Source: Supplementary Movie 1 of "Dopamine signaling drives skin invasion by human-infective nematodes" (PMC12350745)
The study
The authors place single infective third-stage larvae (iL3s) of the human-parasitic threadworm Strongyloides stercoralis on pieces of mammalian skin, film them, score their behaviour by hand, and test what nerve signalling does in it.

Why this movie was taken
It is part of the basic description of how an untreated larva behaves on skin. One iL3 of the transgenic strain EAH435, used as the wild-type control, was put on an excised piece of rat skin, plucked of fur and suspended over saline at room temperature. The larva expresses the red fluorescent protein mScarlet-I from the Sst-act-2 promoter, which marks its whole body; it is shown here in greyscale, so the worm should be brighter than the skin. Single-panel view from a fluorescence zoom microscope (dsRed filter). Images are 2 per second, played at 8 per second (about 4 times real speed); some frames are repeated in the file. The authors added text labels naming behaviours. No clock or scale bar is visible in the frames checked (first and last), and the scale is not stated.

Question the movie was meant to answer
What does a single infective larva do over time when placed on the skin surface, and where does it do it?

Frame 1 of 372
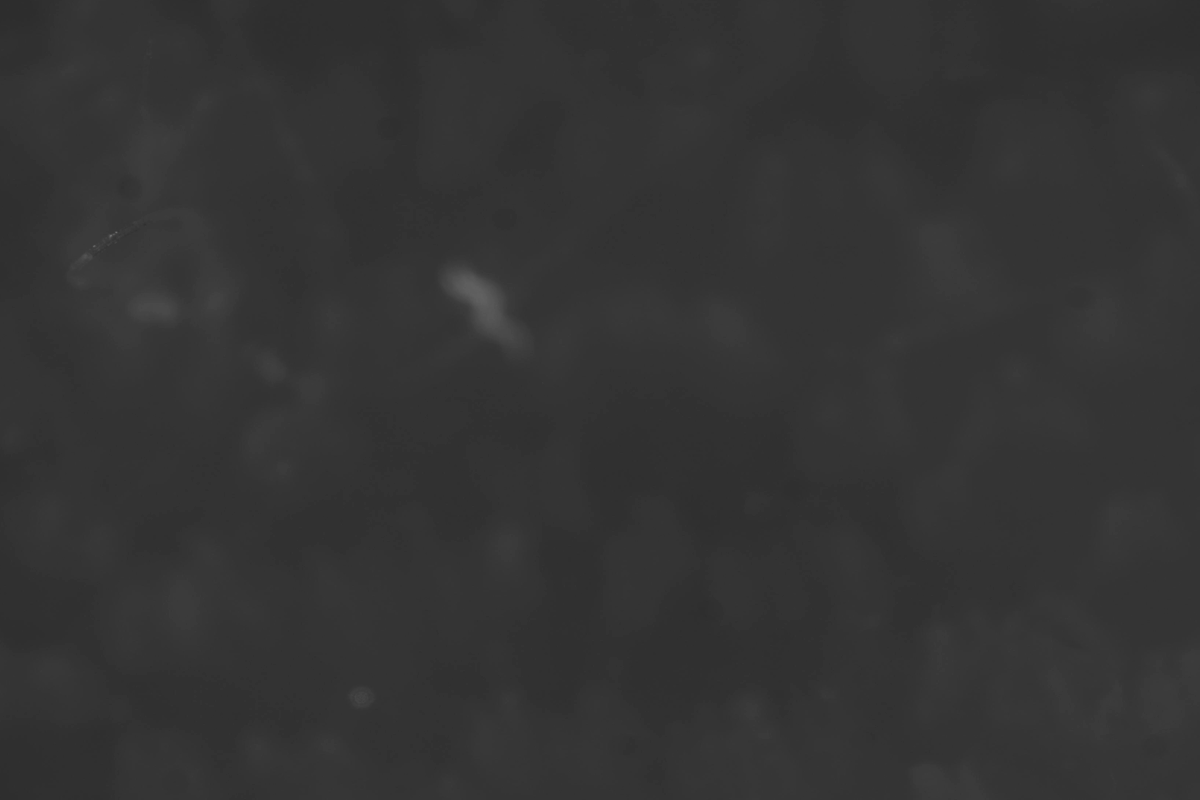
A single infective larva of *Strongyloides stercoralis* lies on rat skin, a non-feeding, developmentally arrested stage that must enter a host to resume growth. Such larvae live on stored reserves, and in other work their head sensory neurons detect host cues such as heat and odours. Waves of alternating dorsal and ventral body-wall muscle contraction drive crawling, and the same muscles presumably supply force when the head pushes against skin. The barrier is the tough, dead, keratinised outer layer over living epidermis, interrupted by hair follicles. The movie asks how the larva's nervous system divides its time between exploring this surface and trying to breach it, and where attempts occur. At room temperature, warmth is a weak cue, so contact and skin chemistry probably matter more.

The larva, marked by mScarlet-I from the *Sst-act-2* promoter, is the brightest body here, with a shallow double bend that fits an undulating posture. One end is brighter and broader, but I cannot assign head or tail, or movement, from one frame. Its blurred outline probably reflects focus, so neither its true length nor its depth is readable, and nothing yet shows entry. The fainter patches are probably skin autofluorescence.

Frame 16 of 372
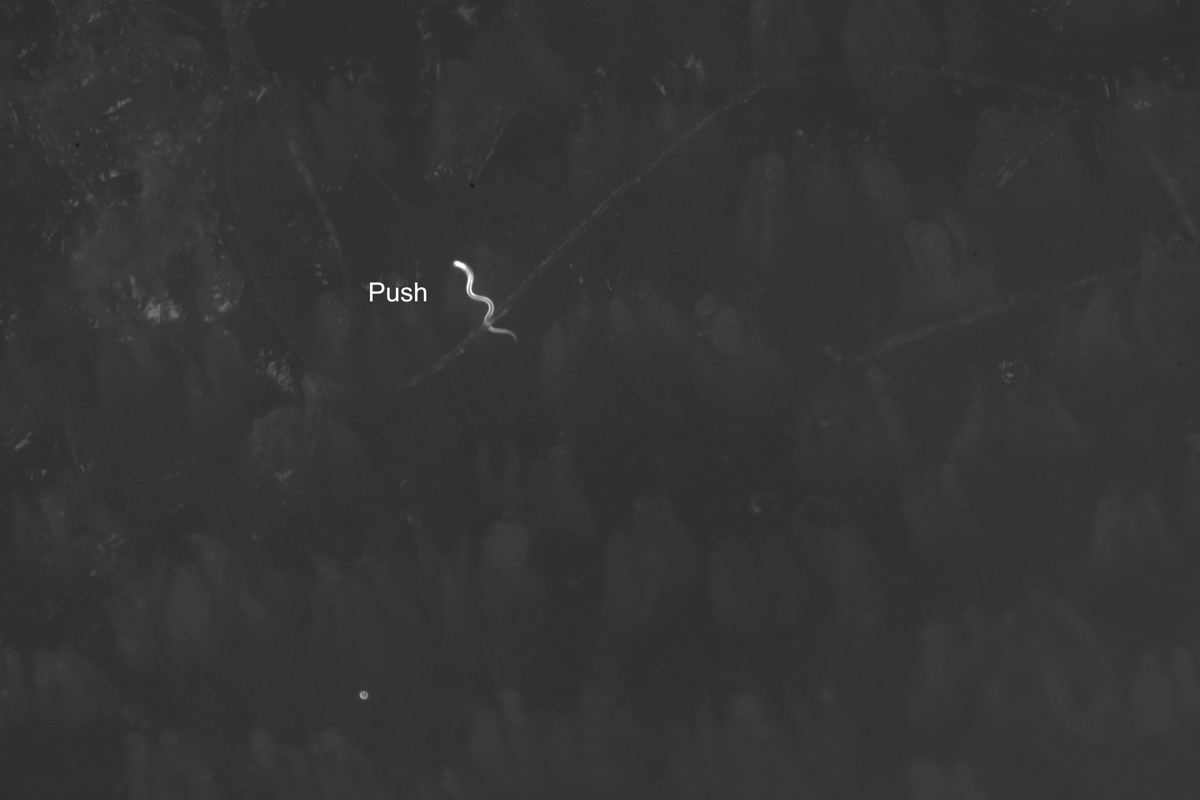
The larva is working its body in place: its muscles keep bending it while its blunt end hardly moves, which fits the authors' label, "Push". Travelling bends would normally carry a crawling worm forward. Here the thin rear changes its curve while the front stays near the same spot, so some of the muscle work is probably pressing the head against the keratinised layer. Contact sensed at the head may favour this over crawling, but the frames cannot show that.

With focus restored, the body is a slender wave of several bends, not the shallow double bend I described. The blunt, brightest end is probably the head and the tapered end the tail. In other work the act-2 promoter drives strong body-wall muscle expression, consistent with the paired bright lines along the body. The head's extra brightness could also come from tilting toward the skin. The whole body remains visible, so there is no sign of entry.

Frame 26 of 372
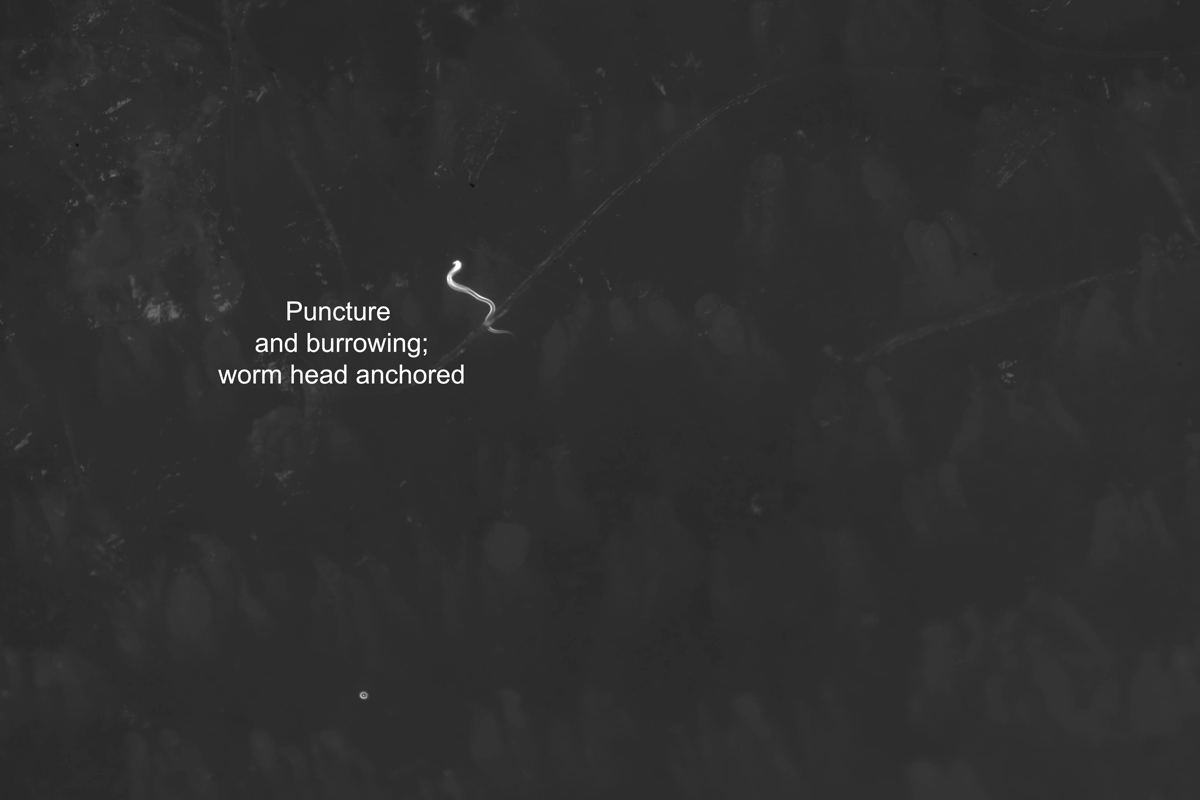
The larva has gone from pressing on the skin to holding on to it: the authors now score "Puncture and burrowing; worm head anchored". During the push, the front end swung only slightly and straightened around nearly the same contact point, while the rear kept its bends. Then the front body bowed sharply to one side just behind a tip that stayed put. A free head would be expected to slide or swing with that bend, so a tip caught in the keratinised layer fits better, with the body muscles now driving force against a fixed point. The label also supports calling the bright, blunt end the head.

Penetration is probably only tip-deep, since nearly all the body is still visible on the surface, but this top view cannot measure depth. In other work, infective larvae secrete astacin metalloproteases thought to help them breach skin; whether enzymes help here is not visible.

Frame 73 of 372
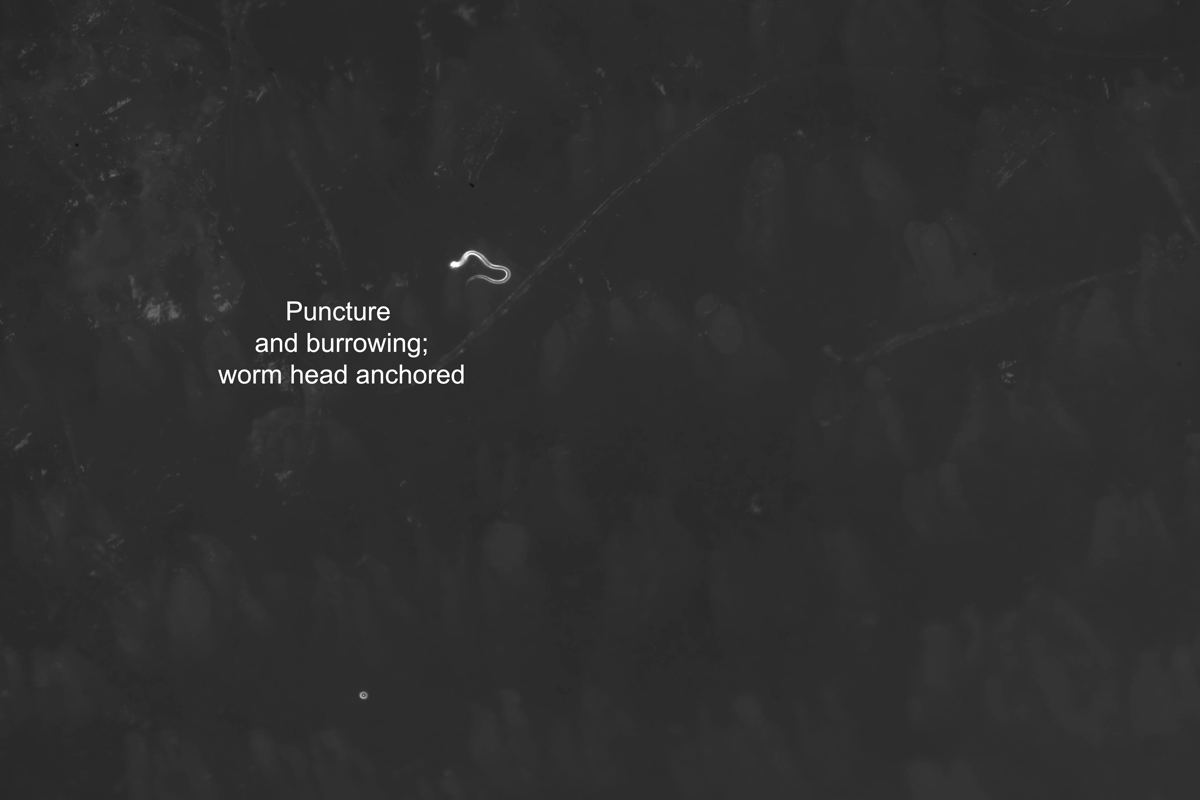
The larva stays fastened by its head and works against that fixed point, which strengthens the case for anchoring. Its bright tip barely moves while the body behind it folds into tight bends, opens into a broad loop and swings the tail from pointing away to lying back toward the head. On open skin, bends this large should shift the head too. With the head held, thrust from the body-wall muscles probably goes partly into pressing the tip and partly into buckling the body, which has little else to grip.

The rear then settles into a nearly steady hook, but the neck keeps working. A bend forms just behind the tip, deepens over two or three seconds, then snaps across to the other side within one half-second image. This happens five times, about every three seconds. A free head would carry such bends forward as crawling; here the neck probably loads against the blocked tip until it buckles across, so the larva is thrusting rhythmically rather than pausing. About the same length of body remains visible, so there is no clear sign of deeper entry: the larva has a hold but is not obviously advancing.

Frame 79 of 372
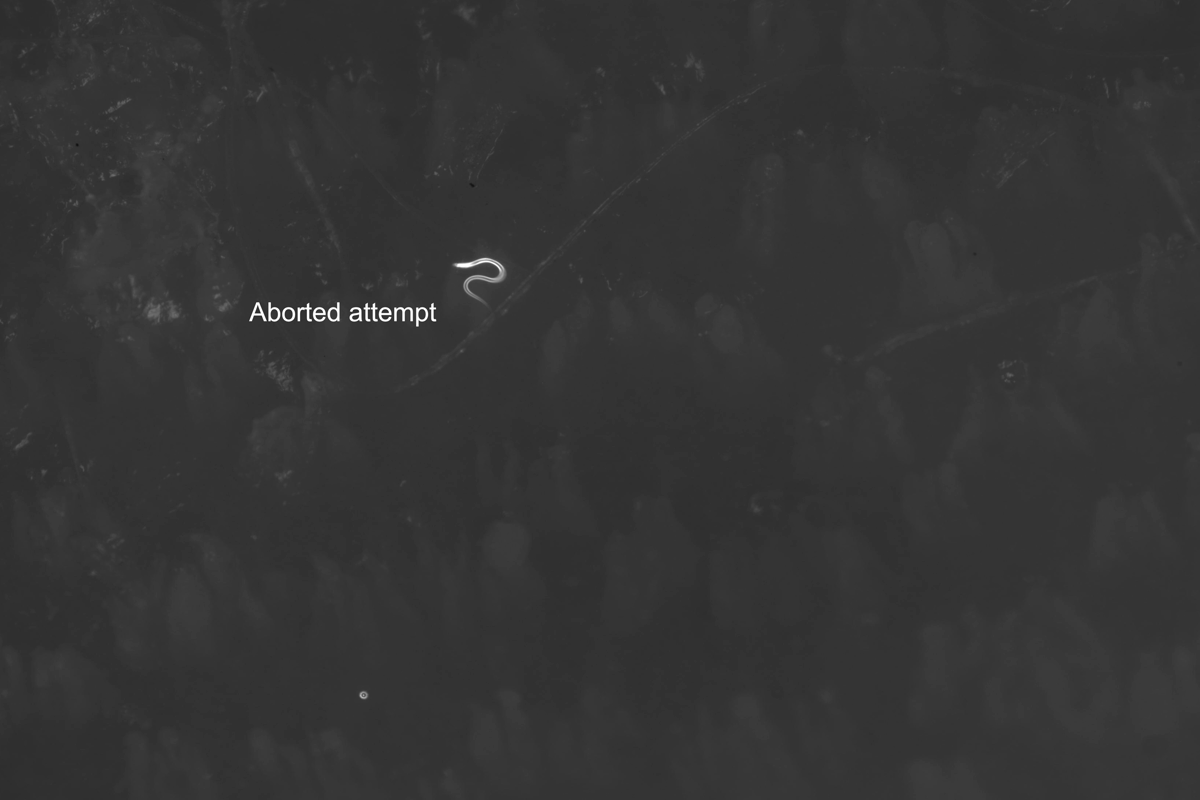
The larva has given up this entry attempt: its head appears to come free of the skin, and the authors now score "Aborted attempt". It makes one more neck bend in the hooked posture. Then, within about one image, its kinked front straightens and its rear slides backward along its own track, so the tail comes out from beneath the body by about a quarter of a body length. The bright knob at the front becomes a slender, tapered tip lying in line with the body. This supports the idea that the head had been tilted steeply into the skin, so its earlier bluntness was probably foreshortening rather than its real shape.

The tip is still close to the same spot, so the larva has released its hold without yet travelling. In other work, larvae that abort a penetration attempt either reverse out or turn around inside the skin (PMC12495621); the backward slide fits reversing out. It may be an active switch to withdrawal by neurons controlling the body-wall muscles, or elastic recoil as the tip lost its grip. Either way, a puncture does not commit this larva to entry, leaving it free to try elsewhere.

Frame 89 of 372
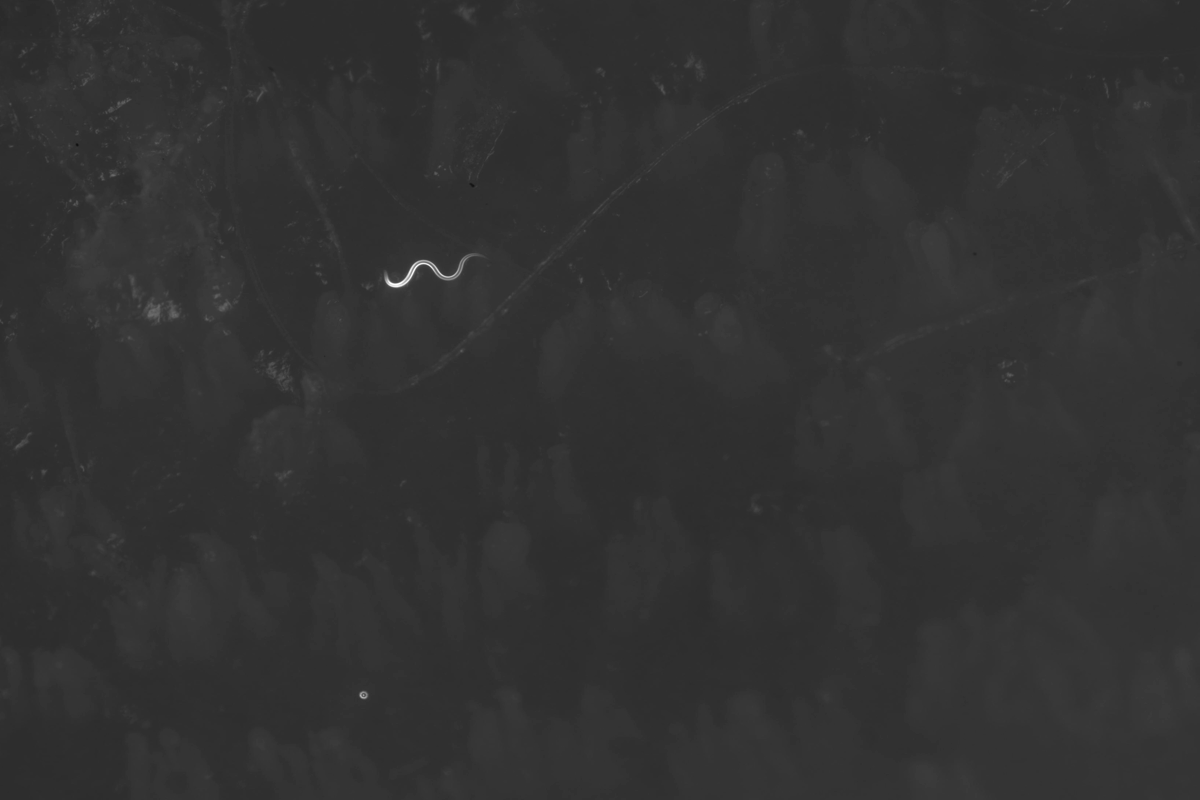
The larva has left its failed entry site and is crawling again, with its body-wall muscles now carrying it across the skin rather than working against an anchored tip. The tip first hooks to one side near the old spot, then leads the body forward by roughly half a body length. This confirms that the bright end is the head.

Each new bend begins at the head and stays almost fixed on the skin while the body slides through it, until the folded tail is drawn out along the same track. The contraction wave is therefore passing tailward along the body about as fast as the larva advances, with little slip. In *C. elegans*, motor neurons that sense bending in neighbouring segments help pass such waves along; similar circuitry probably works here. Grip may come from a thin moisture film. The whole body is in view and the "Aborted attempt" label has gone, so the larva has promptly resumed exploring, with no new puncture visible.

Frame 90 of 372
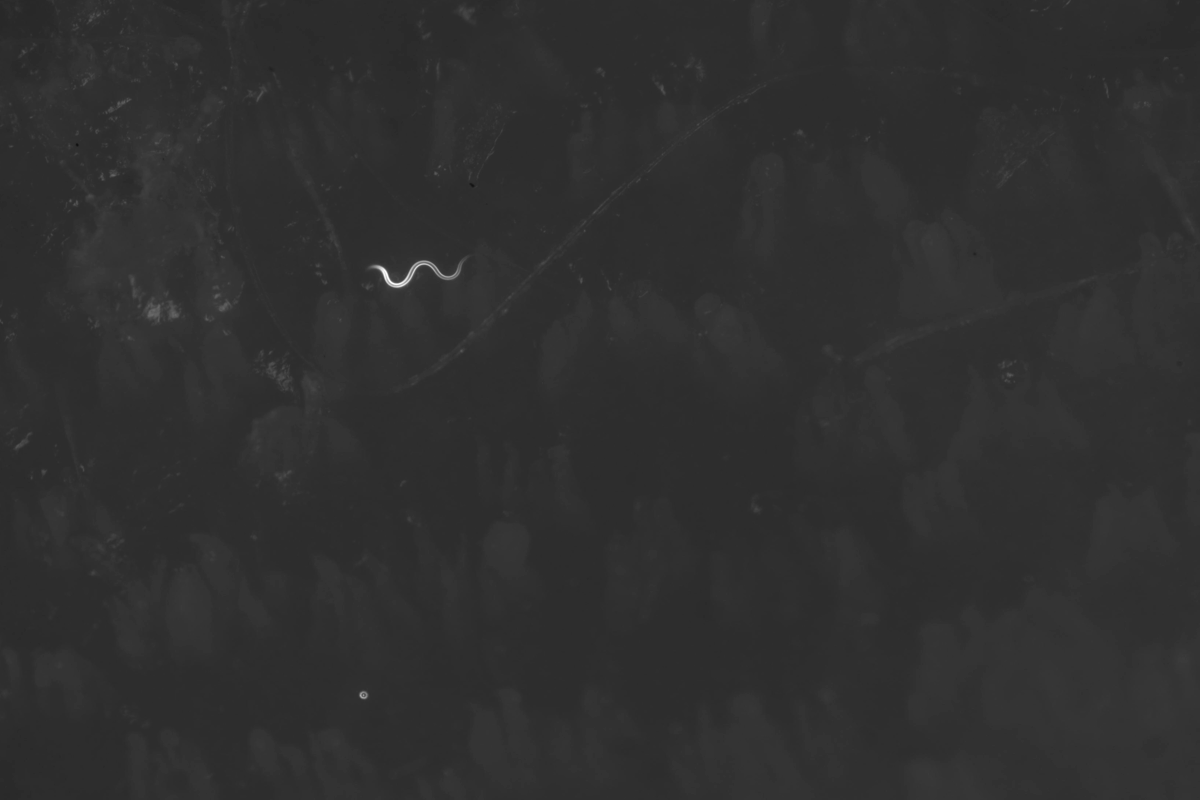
The larva keeps crawling forward, and its head is already starting the next bend. The tip, which had been curving to one side, extends ahead and begins to turn the other way, while the trough and crest behind it stay almost fixed on the skin and the tail draws in along the track by about the same amount. This supports the low-slip crawling described before: the body-wall muscles pass each bend tailward as fast as the larva advances, so the head alone sets the path.

The larva covers roughly a sixth of its body length in what is probably one half-second image step. Alternating dorsal and ventral contraction in the head, probably driven by head motor neurons, would produce this reversal. The tip looks faint and soft, perhaps because it tapers or tilts out of focus, but it advances freely and no behaviour label is shown, so nothing suggests renewed pushing or puncture.

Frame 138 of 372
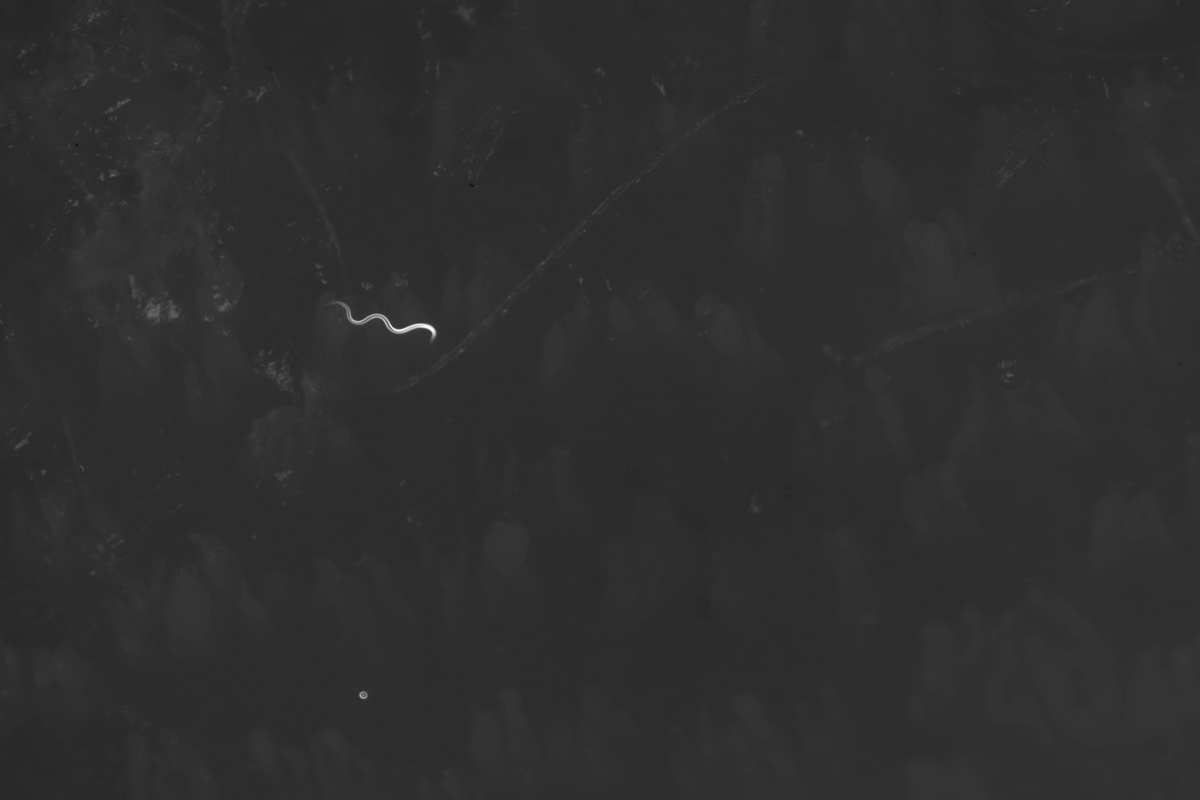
The larva interrupts its crawl for a second push, fails to enter, then turns and explores in nearly the opposite direction. During the push its head becomes blunt and bright, as before, probably because it tilts toward the skin. The tip stays at one spot while the rear keeps advancing, so the front body folds into a tight hook: thrust from the body-wall muscles is bending the larva against a blocked head.

The authors score only "Push", so a stationary tip with a bowed front, which I earlier took as evidence of anchoring, does not by itself show puncture; friction or stiff keratin could hold it too.

Once the label disappears, the hook opens, the head slips free, and the larva crawls about a body length head first, its rear following around the bend. This is a steered turn rather than backward crawling, probably driven by biased head and neck bending. The whole body remains visible, so pushing seems to be a reversible test of the surface.

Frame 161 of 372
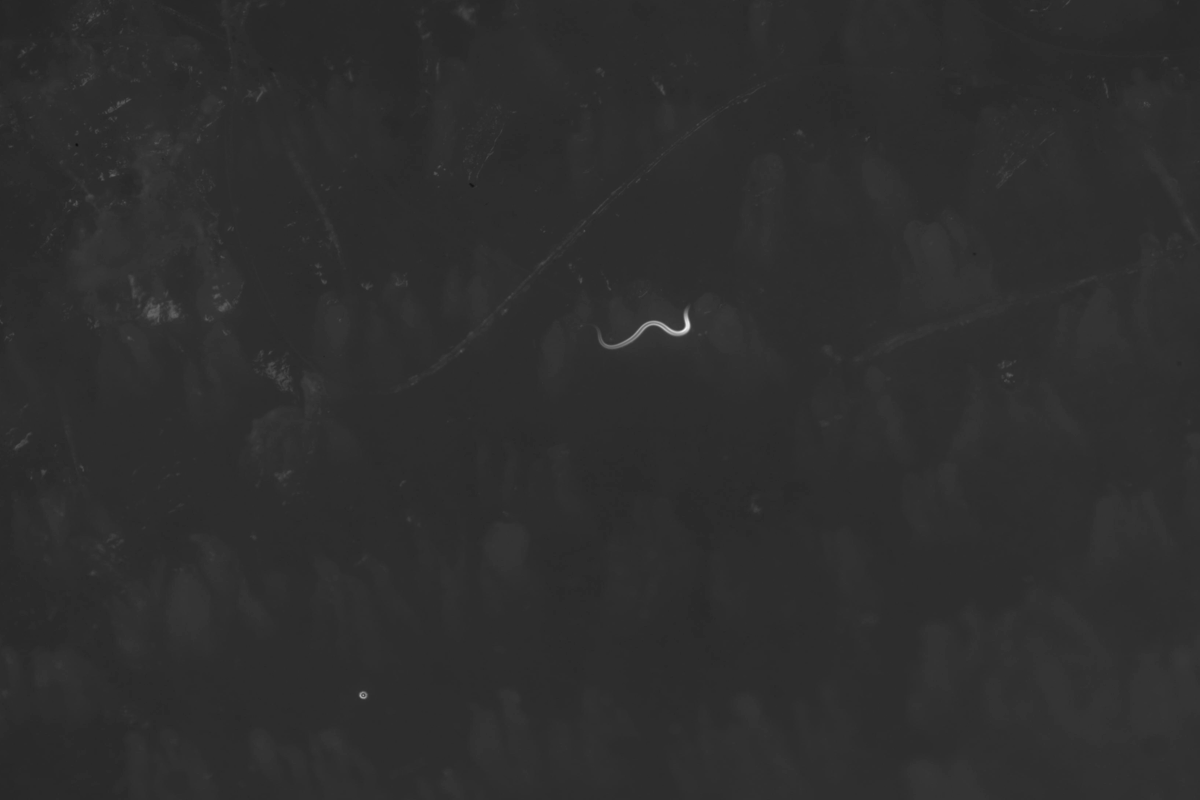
The larva is in sustained forward exploration, travelling about two body lengths head first with no behaviour label and no visible push or entry. It slips beneath a thin line without stopping, and its tail follows through the same place. Its mScarlet-I signal dims and blurs just where the line lies over it, so the line is probably a loose hair rather than a crease. The larva's rear lay under this same hair during its first push, so contact with it does not by itself trigger or prevent a push.

Progress is uneven. After the crossing, the head hooks sharply to one side and then swings forward, leaving a deep S-bend that the rear must follow. Net advance slows until that bend is drawn out, then picks up again. The head and neck muscles are probably varying how far they bend, which changes the path without reversing the larva. Such sweeps might sample more skin, but could simply be steering fluctuations.

The head is strongly turned again, but it is not pinned against a buckling body. A similar hook earlier resolved into crawling, so it need not signal another push.

